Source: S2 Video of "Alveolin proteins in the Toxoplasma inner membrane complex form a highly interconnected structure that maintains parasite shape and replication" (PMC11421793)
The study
The authors delete IMC6, a protein of the cytoskeletal network under the membrane of Toxoplasma gondii, and compare wild-type, knockout and complemented parasites in shape, motility, host cell invasion and replication.

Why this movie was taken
It is the close-up wild-type reference for the 3D motility assay. Extracellular parasites (RHΔhxgprtΔku80 background, no drug) were released from host cells by syringe, mixed with Matrigel in a thin flow chamber, and warmed to 35°C before imaging. One greyscale panel, apparently brightfield, with no fluorescent marker displayed. The methods describe brightfield stacks of 21 slices, 1 µm apart, with a 60X objective; whether each frame here is one slice or a projection is not stated. Blurred objects may be out of focus. The printed clock runs from 0 to about 100 s over 120 frames, about 0.84 s apart. Scale bar 10 µm.

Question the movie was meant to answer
How do individual wild-type parasites behave in a 3D gel: do they move, and if so, along what kind of path and how fast?

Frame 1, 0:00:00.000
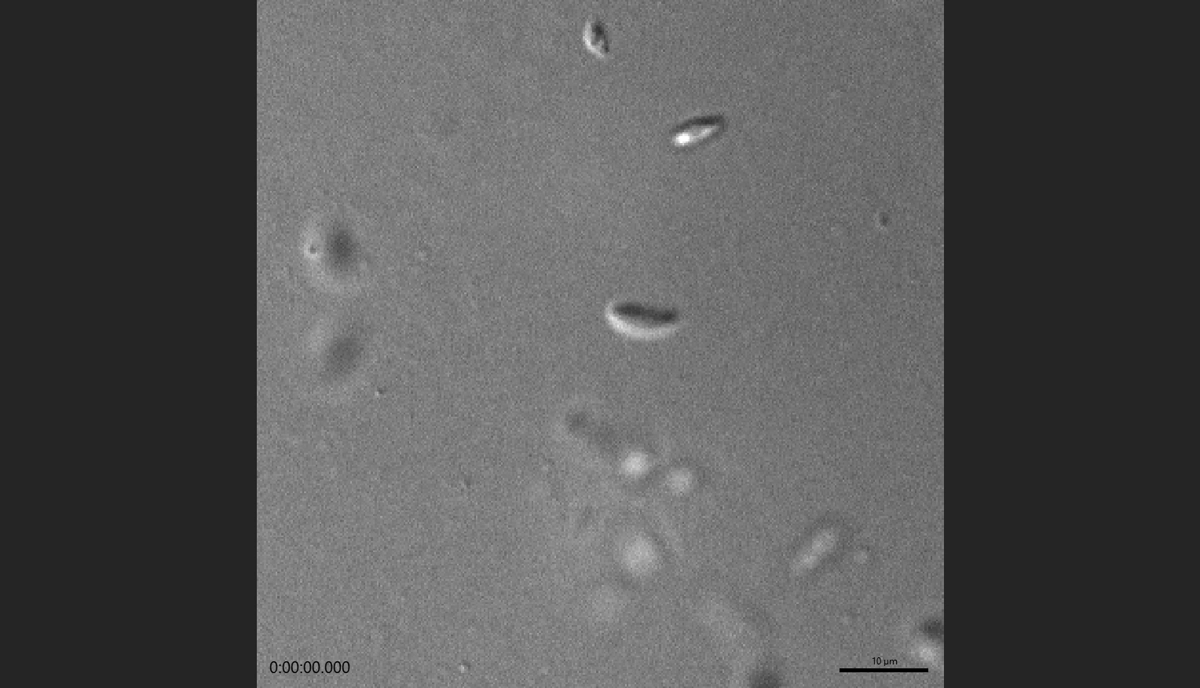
These are wild-type Toxoplasma tachyzoites outside a host cell, the stage at which the parasite must propel itself to find and enter a new one. Each is a single polarised cell with no locomotory cilia or flagella. Under its plasma membrane lie the flattened sacs of the inner membrane complex, lined by an alveolin network (which includes IMC6) and by spiralling subpellicular microtubules that help hold the crescent shape. From other work, apical micronemes secrete adhesins that grip the surroundings, and myosin A, anchored in the inner membrane complex, drives actin and the linked adhesins rearward so the cell glides forward. In Matrigel, tachyzoites typically follow corkscrew-like paths, so this movie sets the normal path and speed against which loss of IMC6 can be judged.

At time zero the parasites are dispersed singly through the gel. The central one shows the intact, smoothly curved crescent, about 8 µm long, expected of a well-supported pellicle. Two shorter profiles nearby are probably similar cells tilted through the focal plane, and the blurred bodies probably include parasites at other depths. One frame cannot show which cells are gliding, nor reliably which end of the central cell is apical.

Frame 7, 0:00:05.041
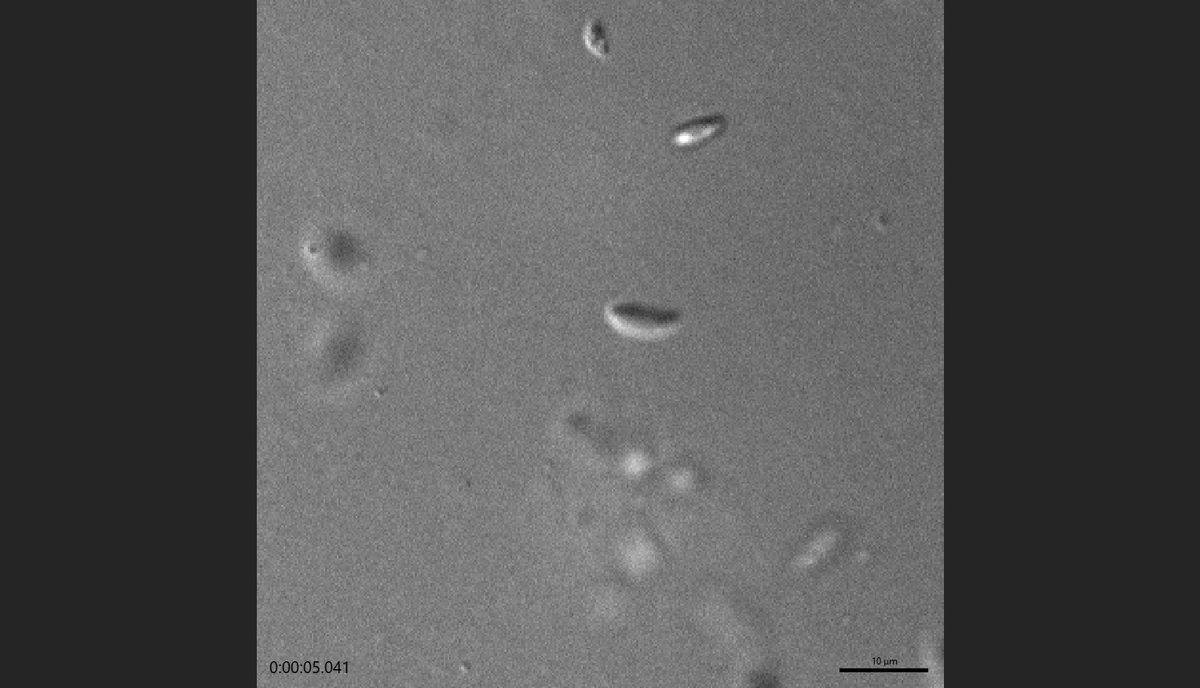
The in-focus parasites are not gliding during these five seconds. The central crescent and its two shorter neighbours keep the same position, tilt and outline, to within frame-to-frame flicker. Tachyzoites gliding in Matrigel average about 0.6 µm/s and peak near 2 µm/s in other work (PMC3906025), so a few micrometres of travel should have shown. The gel is probably holding these cells in place, with their motors either idle or not yet coupled to productive adhesion. That work also finds gliding interrupted by pauses, so a pause this short does not make these cells immotile.

One body at the lower right edge behaves differently: it lengthens, turns and has almost left view by the end. It is a gliding tachyzoite, because the paper's wider view of the same field shows it sharpening into a crescent and covering about 3 µm by 5 s, most of it after 3.4 s, while its neighbours stay put. Bulk flow of the gel therefore cannot explain it.

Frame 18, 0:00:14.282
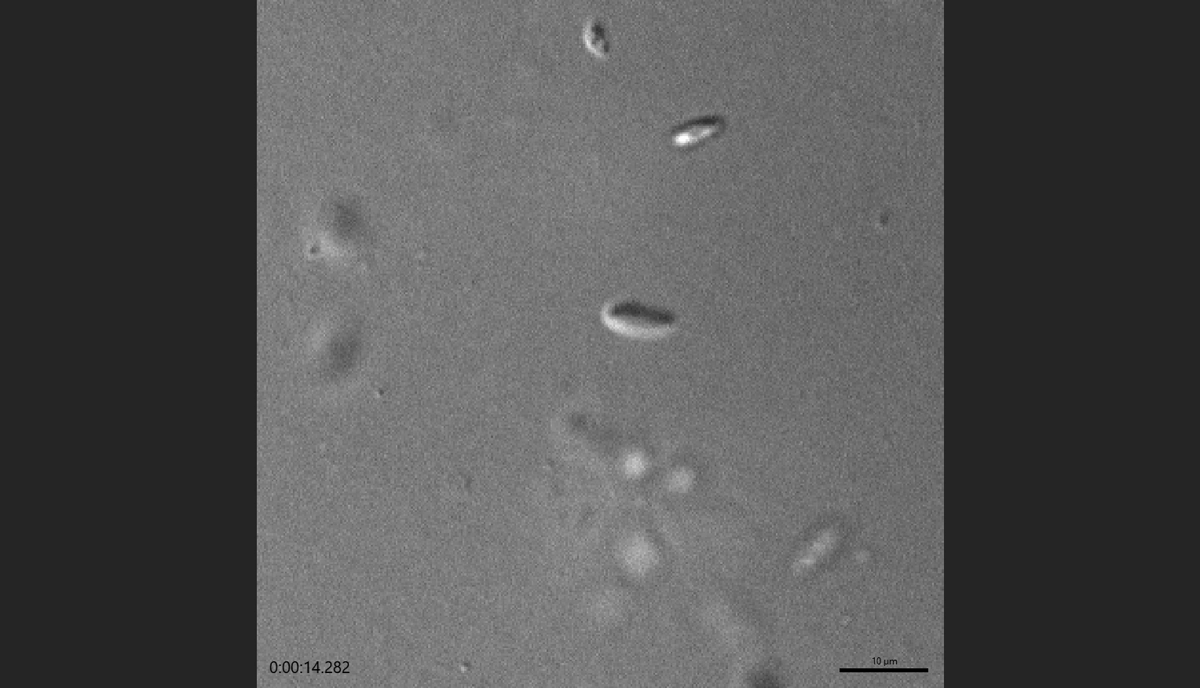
One parasite now breaks from rest while most of its neighbours stay still, which supports intermittent, asynchronous activation of the glideosome. The upper of the two blurred bodies at the left edge first edges sideways, then turns and makes its largest shift, about 2 µm between roughly 11 and 12.6 s, before slowing. The speck beside it and the lower body hold position, so the gel is not carrying it. It is probably a tachyzoite whose actin-myosin motor has engaged adhesins gripping the matrix. The bent path could be part of a corkscrew turn, but defocus hides rotation and any travel in depth.

The parasite leaving at the lower right shows a complete bout: in the wider view of the same field it covers about 6 µm more from 5 to 10 s, at roughly 1.2 µm/s, then stops abruptly.

The central crescent holds until about 12.6 s, then shifts by roughly half a micrometre along its long axis, its outline changing slightly. Nearby cells do not shift, so this may be the start of gliding or a small roll; it is too small to identify the leading end. The two shorter in-focus parasites remain stationary.

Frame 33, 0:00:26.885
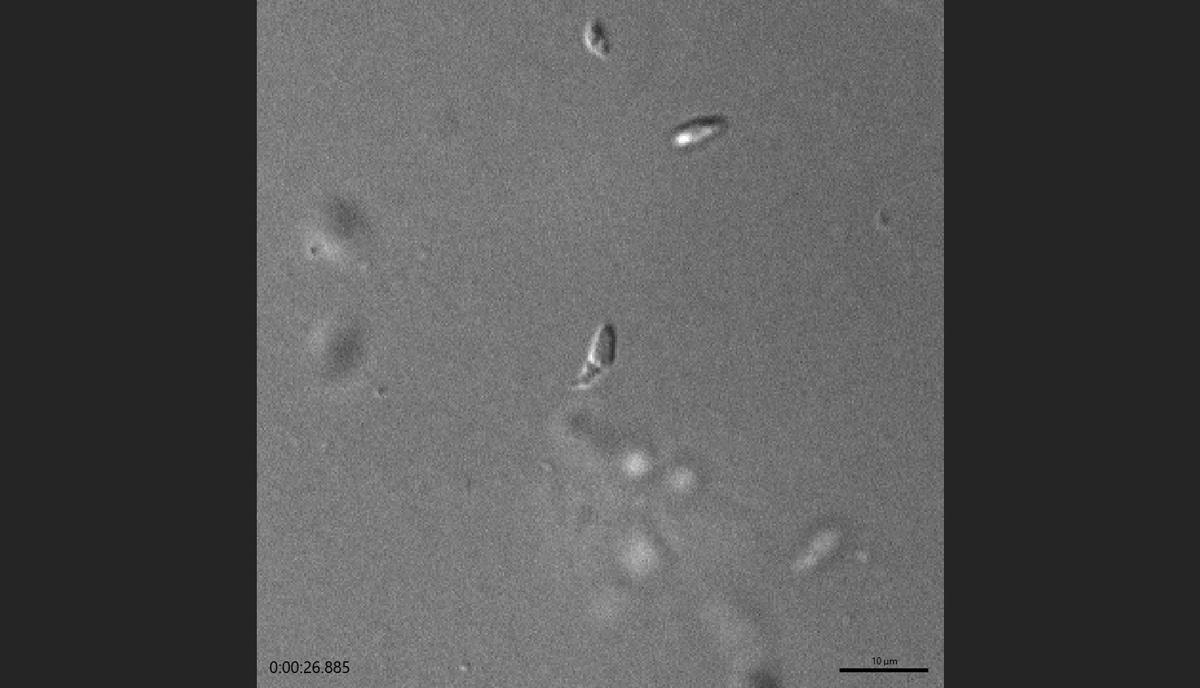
The central parasite is now gliding, so the small shift at about 12.6 s was probably its start. One end bends and hooks aside by 18–20 s, and the rest of the body follows around the same turn, swinging through roughly 70°. Because this end leads throughout, it is almost certainly apical. The tip advances slowly through the bend, then at about 1 µm/s after 23 s. The stationary neighbours and gel specks exclude drift.

Tip first, body after is what adhesins gripping Matrigel near the apex and being drawn rearward by actin-myosin would produce. The turn could be part of a corkscrew, but no full turn is visible yet, and projected speed misses travel in depth.

The body also changes width abruptly as it moves. At 19–23 s a slim front emerges from a broad rear, the step between them staying within about a micrometre of one place, and from 25 s a thin tip again projects ahead of a broad body. In other work, every wild-type tachyzoite that moved at least a body length in Matrigel formed such constrictions, which start at the apex and stay fixed in the matrix while the parasite pulls itself through (PMC9839348). These steps are probably that attachment ring rather than a chance gap in the gel, although rolling or tilting could contribute.

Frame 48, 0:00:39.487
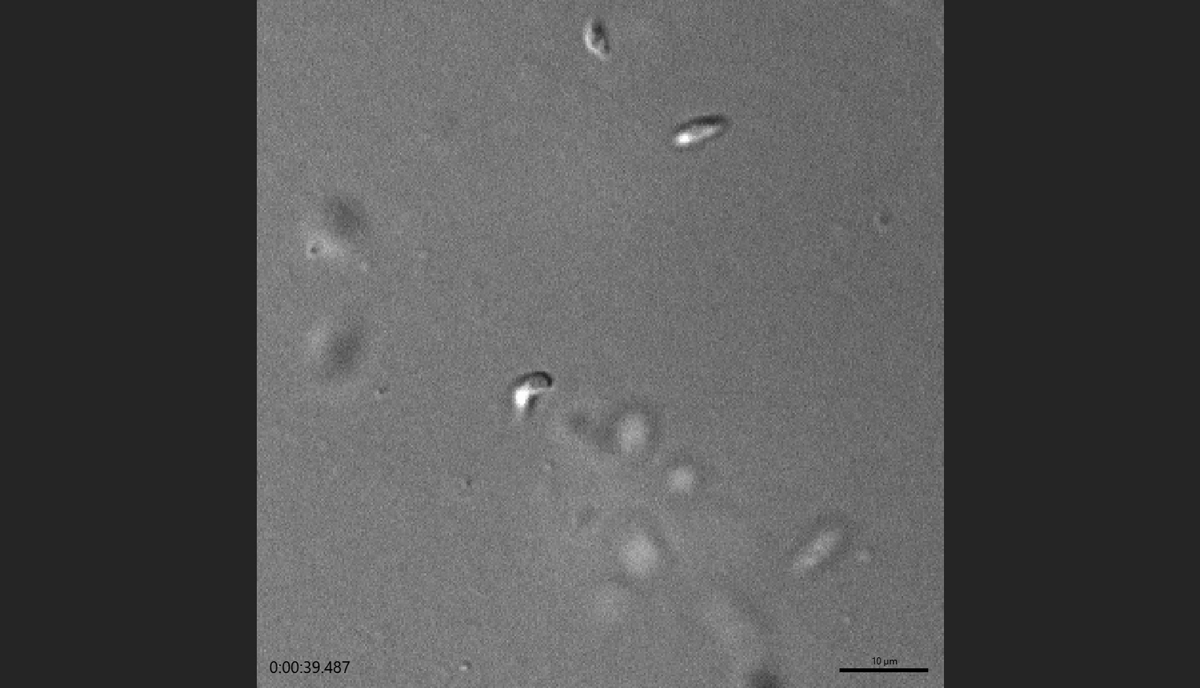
The central parasite keeps gliding tip first, its middle advancing about 9 µm in 12.6 s, but it moves unevenly. The tip slows from about 1 µm/s to roughly 0.5 µm/s by 33 s, while the rear catches up fastest at 33–37 s. The body axis swings one way, then the tip hooks back the other way from about 35 s. Alternating bends are what a corkscrew would look like in projection, though a full turn is still not shown. The shortened outline and changing contrast at the tip suggest it is also tilting through depth.

The parasite pulls itself through a constriction. A notch forms in its inner flank just behind the tip at about 29 s and stays at nearly the same spot in the gel until about 34.5 s; the body slides past, so the notch ends up well behind the middle and is then lost. This is how the attachment ring described for tachyzoites in Matrigel behaves, stationary in the matrix and passing from front to rear along the cell (PMC9839348). A fixed gel pore would look similar.

A blurred body nearby, probably another parasite, starts moving after about 36 s, covering some 3 µm; its neighbours stay still.

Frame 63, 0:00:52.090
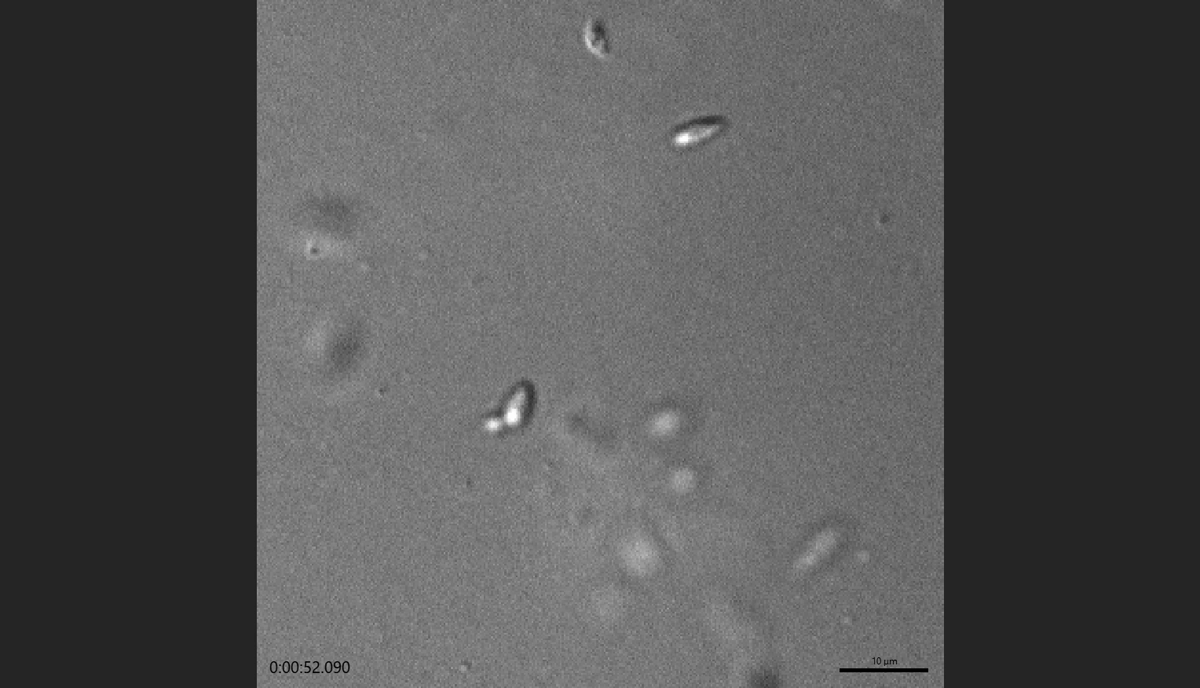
The central parasite is still advancing, but slowly and in steps, probably because its front is entering a new constriction. From 39.5 to 43.7 s the hooked upper end, which is the rear, follows the front around the bend and the body straightens. The leading lower end tapers into a thin projection that barely advances at 45–48 s, then pushes out sideways and by 52 s swells into a rounded knob joined to the body by a narrow neck. That end gains only about 4 µm in 12.6 s (about 0.3 µm/s in projection). In other work each new constriction forms at the apex, typically once the previous one has reached the rear (PMC9839348). A front that re-expands beyond a neck fits that cycle, although tilt through depth could exaggerate it.

The nearby blurred body travels about 4 µm, fastest at 45–50 s, elongating and then rounding, probably as a parasite turning through depth. The upper blurred body at left also shifts or tilts slightly; the two shorter in-focus cells stay put.

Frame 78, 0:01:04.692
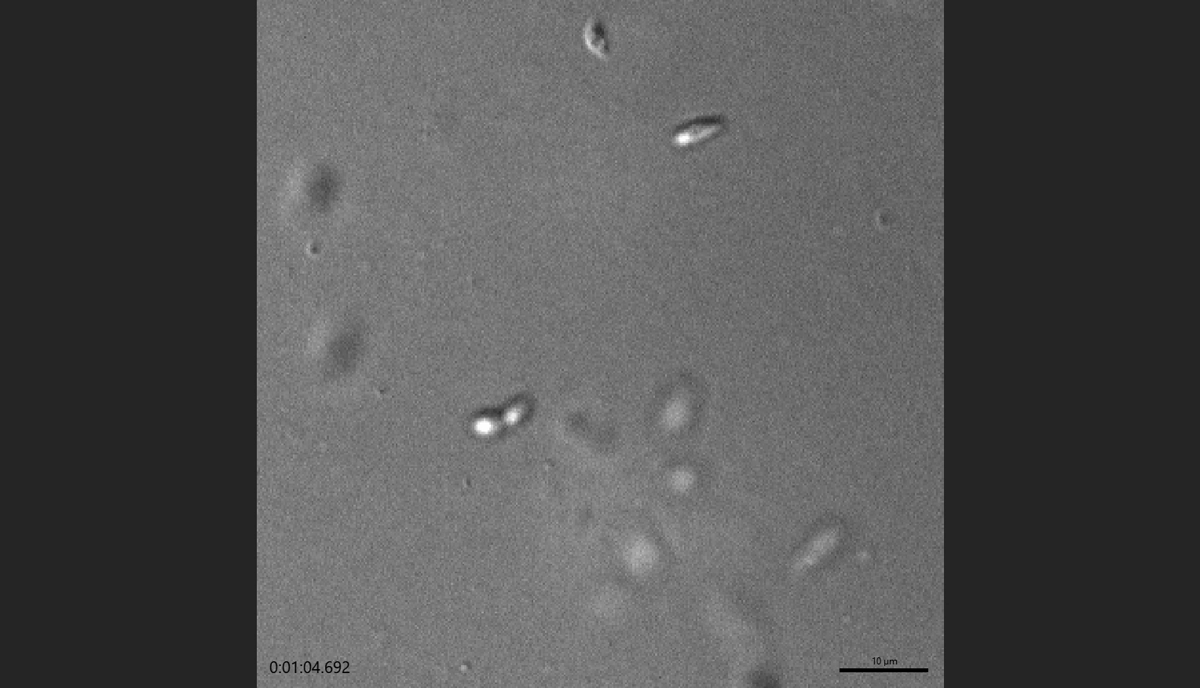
The central parasite pushes more of its body through the constriction, then stalls about halfway. From 52 to about 59 s the knob at the leading end swells while the rear part shortens and swings into line. The neck between them stays within about a third of a micrometre of one spot in the gel, so tilt alone is an unlikely explanation. In other work such a neck is a ring where the parasite grips and pulls on the matrix, and it squeezes even the nucleus (PMC9839348); a gel pore remains possible here. The front gains only about 1 µm, so most of the visible work is moving contents forward. After 59 s both lobes almost hold still; perhaps the nucleus is resisting passage, or motor drive has paused.

Two blurred bodies, probably parasites, restart after 60–62 s. The upper left one turns and shifts about 3 µm past its stationary speck, and the one near the central cell elongates and shifts nearly 2 µm. The shorter in-focus parasites remain still.

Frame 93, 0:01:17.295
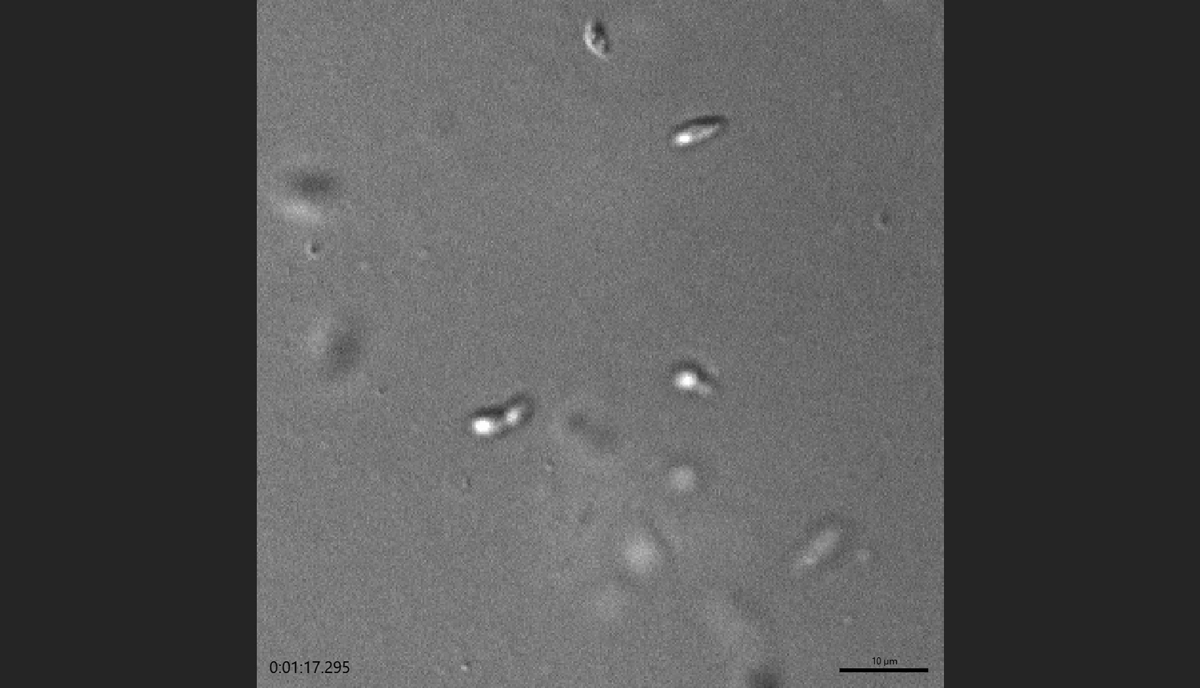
The parasite at right of the central cell is gliding through depth, which shows that the path here is truly three-dimensional. It sharpens from a blurred oval into a compact cell by about 73 s, supporting the earlier guess that this body is a tachyzoite. It moves about 4 µm in projection, fastest at 70.5–73 s (roughly 0.6–0.7 µm/s); its true speed is probably higher because the depth component is unmeasured. It then nearly stops advancing and reorients, with a narrow end showing to one side by 77 s. That is compatible with part of a corkscrew turn, but whether this end is apical is unclear.

The central parasite remains nearly stalled, with both lobes almost fixed since 59 s. The two lobes draw slightly apart and the neck fills a little, probably as contents enter it, so the cell may be creeping through rather than fully stopped.

The upper left blurred body turns through a large angle, mainly at 67–73 s, with only about 1 µm of displacement, while its speck stays put. The shorter in-focus parasites remain still, so motility is still asynchronous.

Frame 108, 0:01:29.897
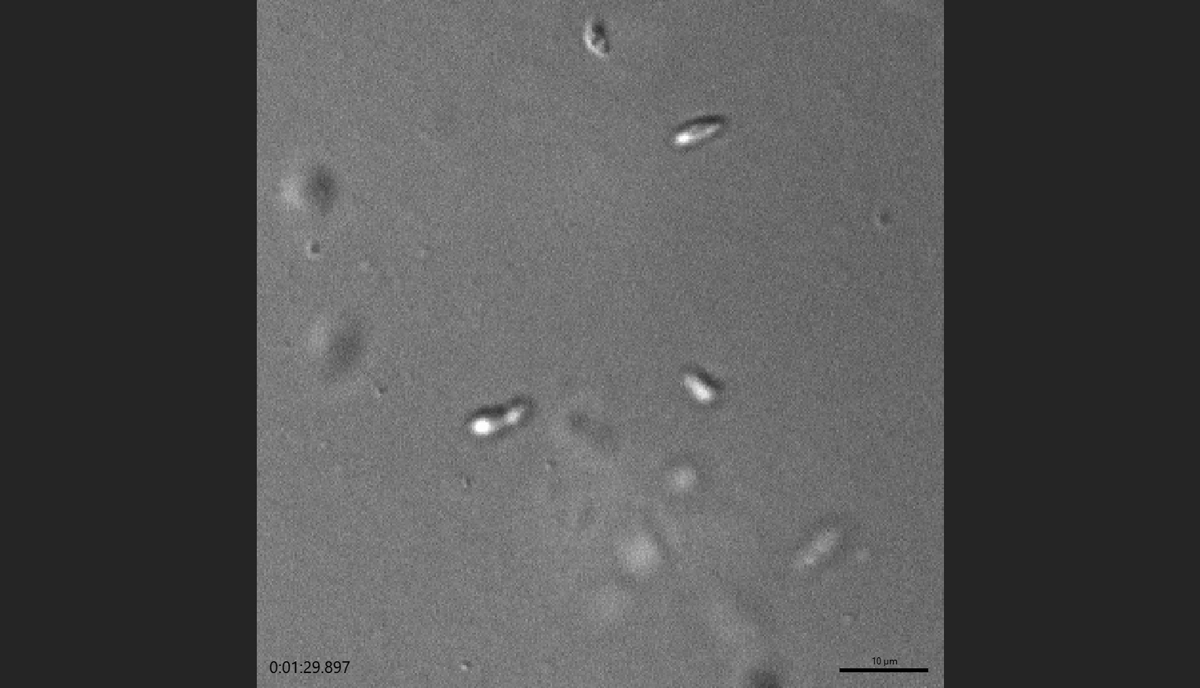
The parasite at right of the central cell pushes its body into the narrow end it showed at 77 s, so that end is now more likely the front. By 79–81.5 s it has two lobes joined by a waist that stays within about half a micrometre of one place in the gel. The front lobe widens from about 1 to 2 µm as the rear lobe thins, and by about 84 s the waist is gone and the cell is a short rod, broader in front. This resembles the central cell's squeeze but is mostly finished within seconds, which suggests a brief constriction that the pellicle deforms through and recovers from. Tilting into the focal plane could produce part of the change. After 84 s the front tip holds still while the rear end is slowly drawn in.

The central parasite stays two-lobed, about 30 s after it slowed. Its front lobe has crept forward only about 0.5 µm in that time while the neck fills further, so any passage is very slow.

The upper left blurred body turns again, mainly at 84–86 s, with little displacement while its speck stays put. Repeated turning with so little sideways travel could mean corkscrewing along the depth axis or rotating in place; defocus prevents a choice. The shorter in-focus parasites remain still.

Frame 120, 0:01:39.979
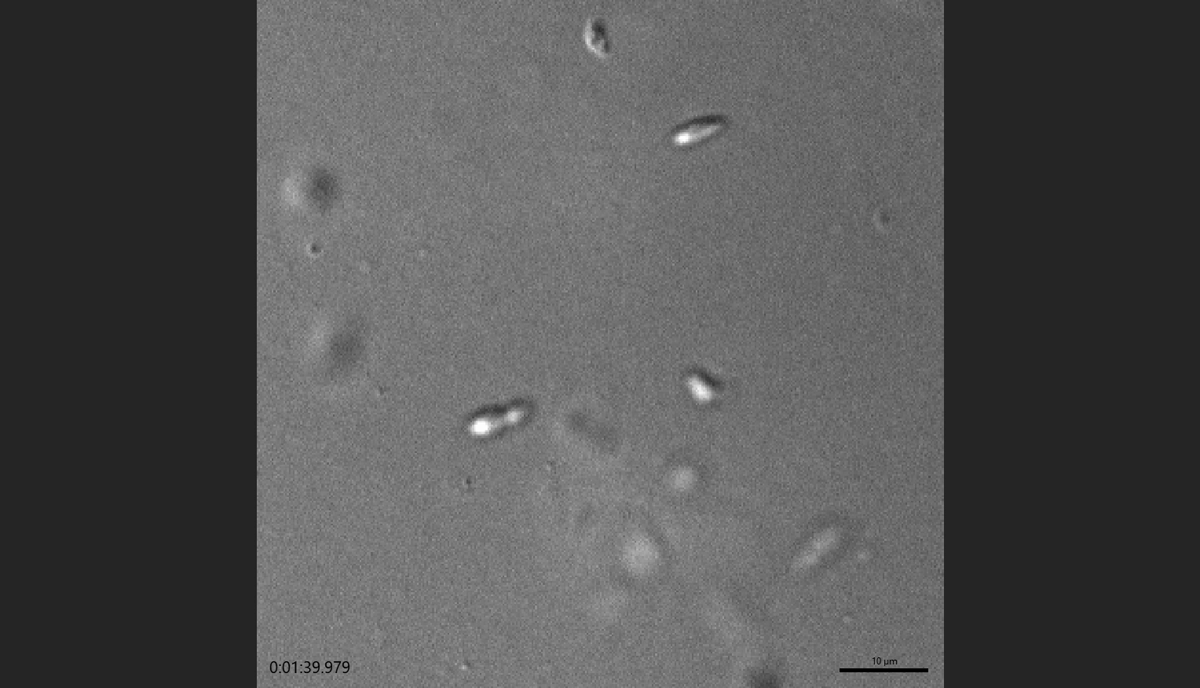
The active parasites have mostly paused, so the movie ends with almost no gliding. The central cell remains two-lobed at the same place, about 40 s after it slowed. Holding that shape so long fits a pellicle kept deformed by a fixed constriction, with too little net force to pull the rear through quickly. The slow filling of the neck and fading of the rear lobe suggest contents still trickle forward; whether the motor is nearly off or pushing against resistance cannot be seen. The upper left body has stopped turning.

The parasite to the right of the central cell shortens steadily from about 4 to 3.4 µm as its rear end is drawn in, while its front tip stays in place. It may be pulling in the last of its body or tilting through depth.

Over the whole 100 s, wild-type parasites glide in bouts separated by long pauses, along bent, depth-changing paths, at roughly 1 µm/s in projection at their fastest. The two shorter in-focus cells never glide. A full corkscrew turn is not resolved.

